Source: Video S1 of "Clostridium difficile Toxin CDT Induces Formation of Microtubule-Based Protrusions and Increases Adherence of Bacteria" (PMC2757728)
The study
The authors treat cultured human intestinal epithelial cells with CDT, a two-part bacterial toxin (enzyme component CDTa, binding and transport component CDTb) that ADP-ribosylates actin and blocks its polymerization. They use time-lapse and other microscopy to ask what the toxin does to cells and how it might contribute to infection.

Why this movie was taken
It is part of the basic description of how live cells respond to the toxin. Subconfluent Caco-2 cells (human colon carcinoma line) received 20 ng/ml CDTa and 40 ng/ml CDTb in the culture medium, and were then imaged. Single panel, transmitted-light DIC, greyscale; no fluorescent marker, so no individual protein is reported. There is no untreated control in the movie. One picture about every 90 s; the printed clock (h:min) runs from 00:00 to 06:58. Scale bar (black, lower right) 20 µm.

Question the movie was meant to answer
Does the shape or surface of the cells change after the toxin is added, and if so how, where and when?

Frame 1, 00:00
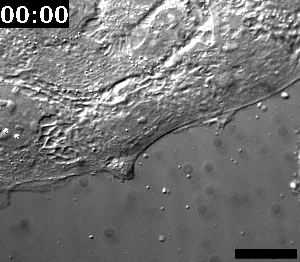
These Caco-2 cells form the edge of an epithelial island, joined to neighbours behind and facing bare substrate in front. In such cells, a cortical actin meshwork under the membrane and actin bundles along free edges set cell shape, while actin polymerization pushes out lamellipodia and filopodia; microtubules extend toward the cortex, which normally helps restrain their growth. The experiment challenges this balance. From other work, CDTb binds the cell surface and, after endocytosis, delivers CDTa across the membrane of acidified endosomes into the cytosol, where it ADP-ribosylates actin monomers, which can then no longer polymerize and cap growing filament ends. Uptake and gradual filament loss should impose a delay.

At 00:00 the cells still look well spread and anchored. The free margin runs as smooth, concave arcs between a few protruding points, a shape typical of edges under contractile tension, probably from actin cables. Only a blunt corner, thin veils and a small spiky tuft reach beyond it. Ridges and folds mark the apparent cell borders and upper surfaces, and the cytoplasm contains refractile granules, possibly lipid droplets or vesicles. I see no clear toxin effect yet, so this is the baseline; without an untreated control, later changes must be judged against it.

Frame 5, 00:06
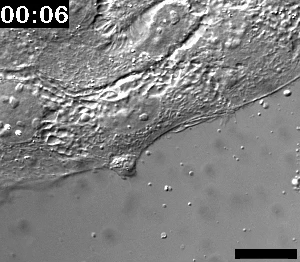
The free edge is still turning over its small protrusions, as expected if its actin can still assemble and disassemble. By about 00:02 the spiky tuft has lost most of its reach and a low, rounded ruffle has appeared beside it; by 00:06 this stretch is a narrow, folded margin with a few short, hair-like projections. The blunt corner looks more rounded and crumpled, but the concave arcs between anchor points hold their course, so edge tension and adhesion seem intact.

Such minute-scale ruffling and withdrawal is common at healthy epithelial margins, and it probably precedes substantial actin modification by CDTa, though without a control an early effect cannot be excluded.

A focus shift around 00:02 accounts for much of the apparent change inside the cells: smooth nuclei with probable nucleoli become clearer, while many small granules fade, so those granules lie at another height, perhaps near a cell surface. I would not call this remodelling.

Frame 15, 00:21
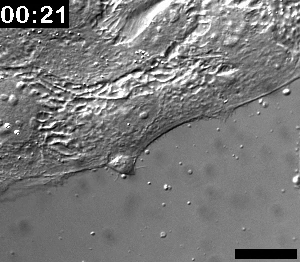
The cells are withdrawing much of their protrusive membrane along the central free edge while edge tension and adhesion hold. The folded veil lining the arc beside the corner shrinks, mostly by 00:13, leaving a smooth, single contour whose course hardly moves. The corner sharpens from a crumpled knob into a triangular point, and by 00:18–00:21 it bears a few fine hairs about 2–3 µm long. The neighbouring tuft keeps changing its short spikes.

Losing the veil without edge retreat suggests that lamellipodial actin assembly has locally slackened while contractile bundles persist. That could be an early CDTa effect, but normal ruffle turnover explains it equally well. The hairs may be filopodia or retraction fibres; their position and shape alone cannot show whether they contain actin or microtubules.

Behind the edge, ridges and folds keep rearranging, so the surface remains dynamic, and a granule cluster regroups near a cell border, probably by motor-driven transport. No cell has rounded up or detached.

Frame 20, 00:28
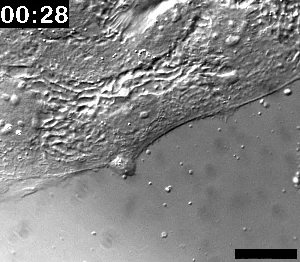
The cells still seem able to assemble actin at their margin, because the broad veil to the left of the corner keeps ruffling. Its front forms a small curled fold at 00:27, which is a ridge-like crease by 00:28, while the firm edge behind it hardly moves. Folding within minutes is typical of a lamellipodium lifting and folding back, probably driven by branched actin polymerization and contraction, although passive slackening of the membrane could contribute. The brighter background there at 00:28 is uneven illumination, not cell thinning.

The corner, a sharp triangle at 00:21, loses its fine hairs and by 00:25 has rounded into a knob again. Since its sharpening has reversed, the earlier change looks more like ordinary protrusion turnover than a progressive CDTa effect. The concave arc holds its course and the neighbouring tuft keeps its short spikes, so edge tension and adhesion persist. Surface folds continue to rearrange farther back, with no sustained toxin response evident.

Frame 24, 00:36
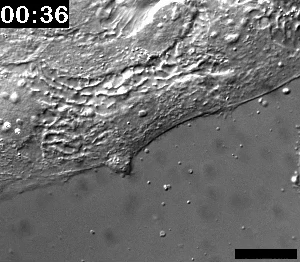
The cells keep remodelling their margin without giving up ground, so lamellipodial turnover still appears to work. In the broad veil to the left of the corner, the curled fold shrinks to a small thickening by 00:31–00:33 and is gone by 00:34, leaving a flatter sheet with a fine, slightly ragged front at 00:36. The sheet also seems to reach a few micrometres farther along the edge toward the corner. Resolution of a ruffle into a flat, still-extended sheet suggests renewed spreading, probably with actin assembly, rather than collapse. The corner becomes a little more pointed again, another reversal of shape, and the tuft keeps its short hairs.

Behind the edge, the folds gather into a more sharply bounded patch, ending abruptly along what is probably a cell border. They may be overlapping or interdigitated membranes under local tension, although a small focus change could add to their sharpness. The concave arc holds, so I still see no sustained toxin effect.

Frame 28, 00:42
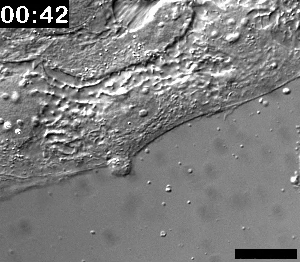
The cells are rearranging the membrane where they meet, while the free edge stays anchored. Along the curved border behind the corner, the granular, ridged surface of the rear cell clears progressively from a crescent about 10 µm long and 2–3 µm wide. By 00:42 this is a smooth strip with a crisp rear margin, while its front line barely moves. One cell may be drawing back an overlapping flap to expose a thin lamella, or fluid may be separating the two membranes. DIC cannot tell these apart, and slight refocusing could sharpen the rim, but the stepwise clearing suggests real local movement. It does not show that the junction has opened.

Nearby, some longer folds break into shorter bumps, so the surface is still being remodelled. The corner rounds into a knob again, the tuft keeps a few hairs, and the veil and concave arc persist. Any CDTa effect on actin therefore remains unproven, with no general retraction.

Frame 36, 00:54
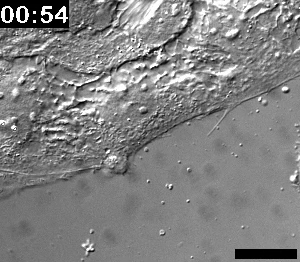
The cell at the tuft now sends out one long, straight process while the edge beneath it stays put. A hair about 3–4 µm long at 00:42 reaches roughly 9 µm by 00:48, pauses, then reaches about 11 µm at 00:54 from a broadened base. Because the margin has not retreated, this is outgrowth rather than a retraction fibre left behind. Its net rate, about 1 µm/min at first, suits a slowly growing filopodium built on bundled actin. Yet if CDTa is weakening the cortex, microtubules could be pushing the membrane out instead. DIC cannot identify the core, but this is the first protrusion to keep extending, so it is a candidate early toxin effect.

At the border behind the corner, the smooth crescent lengthens and widens to roughly 4 µm, which supports real separation or withdrawal of overlapping membrane over a focus artefact. Some folds over the front cell's nucleus flatten. The corner remains a knob and the concave arc holds, so adhesion and edge tension persist.

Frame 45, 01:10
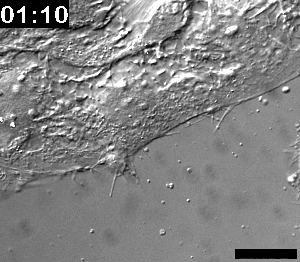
The cells are changing their mode of protrusion: several sites now send out long, thin processes. A second process appears beside the tuft's first by 00:55. At the corner, the knob extends a thin process by 00:58, then becomes a fan of hairs by 01:03, the longest about 10 µm at 01:10. A neighbouring cell across the gap also bears fine hairs by 01:10, and the veil to the left of the corner becomes ragged with short projections.

Spread to separate sites strengthens the case for a CDTa effect, probably weakened cortical actin letting microtubules push membrane outward. Filopodia remain possible, since DIC cannot show the core. The tuft processes cross, bend along the edge at 01:07, then point outward again, so they are flexible and not firmly stuck along their length.

The concave arc holds, so these are not simply fibres left by retreat, and adhesion persists. Stacked folds behind the corner break into finer, disordered relief, perhaps as cortical tension changes, while the smooth crescent persists without clear widening.

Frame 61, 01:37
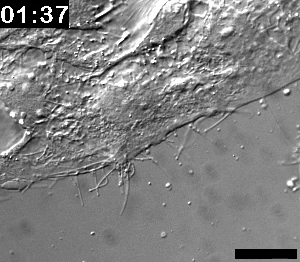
The cells now protrude along most of the free margin, which strengthens the case for CDT weakening the cortex rather than ordinary local turnover. Processes arise at the corner, along the concave arc and from the former veil, whose ragged sheet has given way to thin strands and separate hairs. The longest corner process reaches about 16 µm, against 10 µm before, and processes at the arc reach about 11 µm. They swing, cross, hook and loop between frames, and some disappear. Such length and curling suit microtubules pushing membrane outward with little cortical resistance, though the core remains unseen.

The arc keeps its course, but the corner flattens: its knob draws back about 4 µm, mostly by 01:22, so this anchor point is probably letting go. Its hairs reach far beyond the old tip, so retreat alone does not explain them.

Fine rods also appear over the cell bodies. Beside the left-hand nucleus a smooth area with a thick rim opens from about 01:16, while the pair of bright granules at that nucleus shifts about 3 µm inward. The area may be an intercellular gap, trapped fluid, a vacuole or thinned cytoplasm; DIC cannot decide.

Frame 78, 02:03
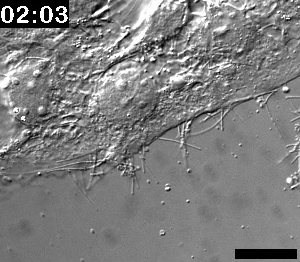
The cells keep building and losing protrusions rather than simply lengthening them, as expected if microtubules push membrane through a weakened cortex while growing and shrinking themselves. Near the corner, one process reaches about 17 µm by 01:49 and is much shorter by 01:54; another bends into a loop at 01:42–01:46 that is gone by 01:49. The longest corner process has gone by 01:42, leaving a beaded tangle with short hairs. At the arc, processes cross and bundle into a beaded stalk about 15 µm long. Sideways bending may mimic some length changes, and the core is still unseen.

The neighbour across the gap now bristles with several processes, so the response is spreading between cells. Straight rods up to about 9 µm also come and go over the cell bodies, supporting protrusion from upper surfaces or borders.

The arc holds, so adhesion persists. The far-left smooth area does not keep expanding and its rim fades by 02:03, partly perhaps through refocusing, which weakens the case for an opening gap.

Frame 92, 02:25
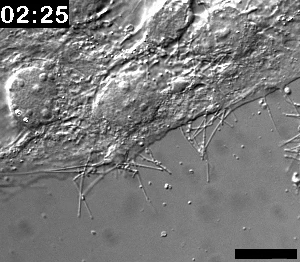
The cells now interlace their processes: separate bases along the concave arc send strands that converge on a shared point 10–15 µm out, with a single hair running beyond it. This convergence appears around 02:10–02:13, loosens by 02:16 and re-forms by 02:25, so the contacts are probably weak and reversible. To the left of the corner, one process, curved at 02:16 and straight by 02:22, shows roughly 20 µm of length at 02:25. Microtubules under a weakened cortex remain the best guess for the core.

The arc holds, but the firm edge to the left of the corner creeps inward, about 3 µm since 01:31, so adhesion there is probably loosening while the taut edge stays straight.

At 02:06 a brief focus change reveals many rods over the cell bodies, supporting protrusion from upper surfaces and making focus a partial cause of their coming and going.

The nuclear outlines sharpen from about 02:13, through refocusing or perhaps thinning of the overlying cytoplasm. The left-hand nucleus gains a thick rim of its own; the smooth area described before lies beside it and is a separate structure, still unidentified.

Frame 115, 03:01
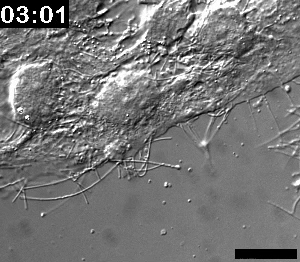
The cells now extend longer processes, and a network is beginning to form along the margin while most of it keeps its hold. From the corner, curved strands about 20 µm long at 02:31 reach roughly 25 µm by 02:39 and more than 30 µm by 02:55–03:01, although overlapping processes may make up part of that length. They sweep sideways beside the margin, so most of their length seems free of the substrate. This combination of length and smooth curvature strengthens my guess of microtubule cores, since ordinary filopodia are usually shorter.

At the arc, the convergence loosens by 02:43, gathers again by 02:49 and is a compact star about 10 µm out at 03:01. Repeated regrouping suggests membrane stickiness or entanglement, and perhaps some bundling, rather than stable fusion.

Between and beside the nuclei, straight and branching strands become more evident from 02:31, so upper surfaces or cell borders probably protrude too. The arc and nuclei stay largely in place and no cell rounds up, but the firm edge to the left of the corner slips back another 1–2 µm, continuing its slow withdrawal.

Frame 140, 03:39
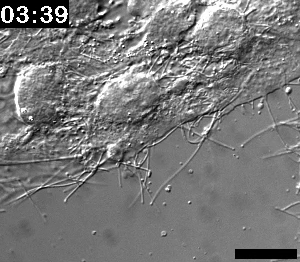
The cells keep very long processes moving through the gap, swinging them in and out of view within minutes. From the arc's star, a curved strand of about 25 µm present at 03:07 is gone by 03:13, and another about 30 µm long appears by 03:22. A third can be followed from about 20 µm at 03:28: it sweeps toward the corner, fades, shows faintly at about 26 µm by 03:33 and is sharp at about 28 µm by 03:39. Its reappearance is therefore mainly a swing back into focus, with net growth of at most about 1 µm/min. Loops at the corner likewise give way to straight processes and a fan. Long, flexible strands that bend without breaking fit microtubule cores, still unseen.

The star is drawn to about 5 µm from the edge by 03:07 and stays recognisable afterwards, so this junction now lasts longer than the earlier contacts. Processes from the island and from the neighbour cross in the gap, an early meshwork between cells.

The central nucleus gains a sharper rim, perhaps as the overlying cytoplasm thins or through refocusing. The arc does not retreat, although the edge left of the corner loses about another micrometre and the left-hand nucleus shifts about as much inward. No cell rounds up.

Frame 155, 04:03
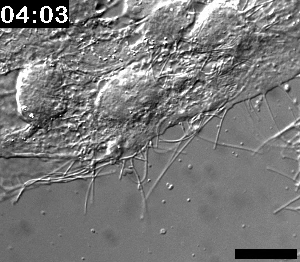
The cells now link their processes across greater distances, turning separate tufts into a connected but still shifting mesh. The long arc process sweeps toward the corner by 03:43, and from 03:55 arc and corner strands converge about 20 µm out, forming a tent-like arrangement that still holds at 04:03. Another arc strand now meets or crosses a process from the neighbour, although DIC cannot show membrane contact. Beside the corner, strands line up in a bundle about 30 µm long. Sticky membranes and flexible cores, probably microtubules, would explain this sorting.

The star stays compact to 03:49, then opens into a looser tangle against the margin, so even this longer-lived junction, about an hour old, comes apart.

Over the cell bodies, rods near the left-hand nucleus meet at angles at 03:55–04:00 and are mostly lost by 04:03, replaced partly by a row of granules, perhaps through refocusing. The arc becomes slightly more scalloped and the nuclei hold their places, but the firm edge left of the corner withdraws another 1–2 µm. The cells remain spread.

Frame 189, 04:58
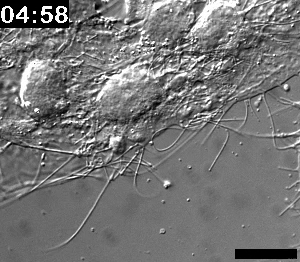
The cells keep replacing long processes, and the margin to the left of the corner goes on giving ground. Its firm edge swings back 4–5 µm at the far end, progressively through the whole interval, while the corner end moves much less. The line stays straight, which suggests remaining tension as adhesion weakens, and the left-hand nucleus shifts about 2.5 µm inward with it. The corner's granular mass has rounded into a compact knob by 04:12. The arc and central nucleus hold, and no cell rounds up.

The tent seen at 04:03 is gone by 04:13, so that link was brief. Near the corner, short processes and loops give way by 04:42 to loops about 10 µm across; a strand sweeps along the margin at 04:49, and at 04:58 a process extends about 30 µm. Such smooth bending and length fit microtubule cores, still unseen, though strands swinging into focus may mimic growth.

From 04:54 one corner process carries a swollen tip, which lies against a fixed particle at 04:58 without displacing it. Vesicles or a curled microtubule inside slack membrane could fill such a tip. Arc processes repeatedly meet a strand from the neighbour and let go again.

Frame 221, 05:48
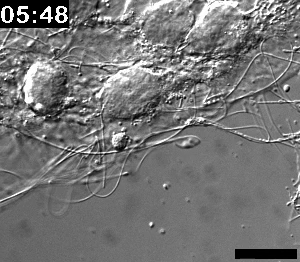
The cells keep extending processes, and the corner process with the swollen tip now lengthens steadily. Swinging and sometimes hooked at its end, it passes the fixed particle by 05:07 and grows from roughly 11 µm at 05:04 to about 34 µm at 05:25, close to 1 µm/min. It then lies straight across the gap at 05:28 before leaving focus. Swollen tips appear on processes lying along the margin from 05:40, and at 05:48 one is an oval about 8 µm long, possibly the same tip enlarged; vesicles or a curled microtubule inside slack membrane could produce it.

Strands along the corner bundle still shift, but a strand from the arc and one from the neighbour stay joined or overlapped across the gap from about 05:01, a longer-lasting contact than before and probably lateral sticking.

The firm edge left of the corner withdraws another 4 µm, gradually, and the left-hand nucleus moves about 2 µm inward, so this side of the cell is losing its hold. At 05:48 surface folds fade and long curved strands appear over the cell bodies, which is a momentary change of focus. The arc and central nucleus keep their places.

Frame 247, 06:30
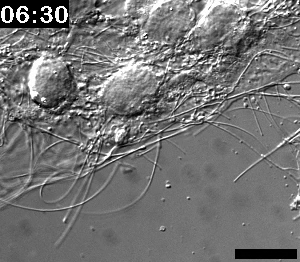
The cells are still renewing their long processes nearly six and a half hours in, so the protrusive machinery, probably microtubules under a weakened cortex, remains active. Near the corner, loose strands and curved processes give way to straight rods; at 06:30 the longest extends about 30 µm, beside sweeping arcs. The large oval swelling is out of focus by 05:54, but smaller swollen tips ride on processes along the margin from about 06:00 to 06:16, so swelling at tips recurs rather than being a single accident.

The strand joining the arc to the neighbour still spans the gap at 06:06 and has parted by 06:09, leaving the neighbour with a free process about 25 µm long that straightens by 06:22. The contact thus lasted about an hour and then released without visible tearing, which fits sticking or overlap better than fusion.

The compact knob at the corner persists beside a beaded tangle, perhaps vesicles or coiled process bases. Focus changes reveal strands over the nuclei at 05:54. The edge left of the corner withdraws a further 2–3 µm and the left-hand nucleus shifts inward about 2 µm, so local detachment continues; the arc holds and no cell rounds up.

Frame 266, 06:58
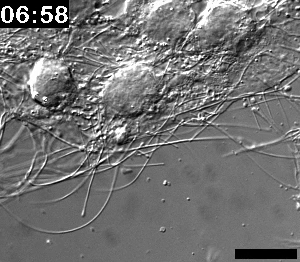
The cells keep a dynamic mesh of processes to the end of the movie, so CDT leaves them able to remodel their surface for hours. The neighbour's straight process swings several micrometres toward the island by 06:45. At 06:49 it appears to line up with a long strand from the corner bundle, spanning the gap, but by 06:54–06:58 their ends are distinct again, so this was brief contact or mere overlap. A sweeping loop near the corner persists, and its visible path is now over 40 µm, perhaps from joined processes. The straight rods beside it are replaced by one of about 15 µm with a small knob at its tip.

Strands between the nuclei rearrange, partly through refocusing. Margin and nuclei hold, with no rounding.

Overall, sustained outgrowth began around 00:48 and spread along the margin by 01:37. Microtubules pushing through an actin-weakened cortex fit best, but tubulin labelling and an untreated control are needed. Such a mesh could catch bacteria, though none are identifiable here.

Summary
Caco-2 cells keep their shape by balancing contractile actin and adhesion against protrusion. From other work, CDTa blocks actin assembly, which weakens the cortex that restrains microtubules. Until about 00:42 the cells mostly turned over veils and short spikes along a taut margin. Sustained outgrowth began at the tuft around 00:48, reached several sites by 01:10 and most of the margin by 01:37, and also involved the neighbour. Processes then grew, bent, disappeared and regrouped, exceeding 30 µm by about 03:00 and forming a shifting mesh by 04:03 that persisted to 06:58. Microtubule cores are unseen here but probable: in the same study's EB3-GFP movie, after 2 h of the same toxin dose, growing microtubule ends lead a protrusion outward at nearly 3 µm/min.

The cells also partly withdraw. The right-hand arc holds, but the corner flattens and draws back about 7 µm, over half of it by 01:37. The edge to its left swings back some 17 µm, steadily from about 01:30 at roughly 3 µm/h. The cells remain attached, with no complete rounding.

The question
Yes: the cell surface changes clearly. Smooth margins with short spikes (00:00, 00:36) become margins bearing many thin processes (02:03), then long, crossing and bundled ones (04:03, 06:58). They arise mainly at the free edge, from the corner, arc and former veil, and on the neighbour; strands over the cell bodies suggest upper surfaces or borders too, less certainly because focus varies. Sustained change starts around 00:48. Overall shape changes less, through withdrawal of the corner and left edge. The movie answers what, where and when clearly, but only partly whether CDT causes it, because there is no untreated control. It cannot identify the process cores. The timing fits other work: in Caco-2 cells given about ten times more CDT, most lamellipodia had gone by 45 min and tubulin-containing extensions had formed by 90 min (PMC9688287).

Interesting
1. The left-hand nucleus moves inward with a pair of bright granules beside it; the pair travels about 13 µm, as the edge in front of it withdraws. Nuclei also look more domed. Actin loss may release flattening forces while local adhesion fails. Movement is fairly certain, doming less so. Test: confocal nuclear height, adhesion and myosin imaging, with controls.

2. Processes repeatedly align, form tents and separate, and one contact with the neighbour lasts about an hour before parting by 06:09, suggesting reversible membrane stickiness or entanglement. Crossing is certain, adhesion uncertain. Test: membrane labels in two colours, electron microscopy, and blocking surface adhesion molecules.

3. The left veil gives way to processes while the edge behind stays taut, straight even as it retreats. Branched, dynamic actin may be lost before stable contractile bundles; CDT also modifies and inhibits the Arp2/3 complex that builds branched actin (PMC9688287). The sequence is visible; the mechanism is a guess. Test: live actin and tubulin imaging, laser cutting of the edge, and myosin inhibition.

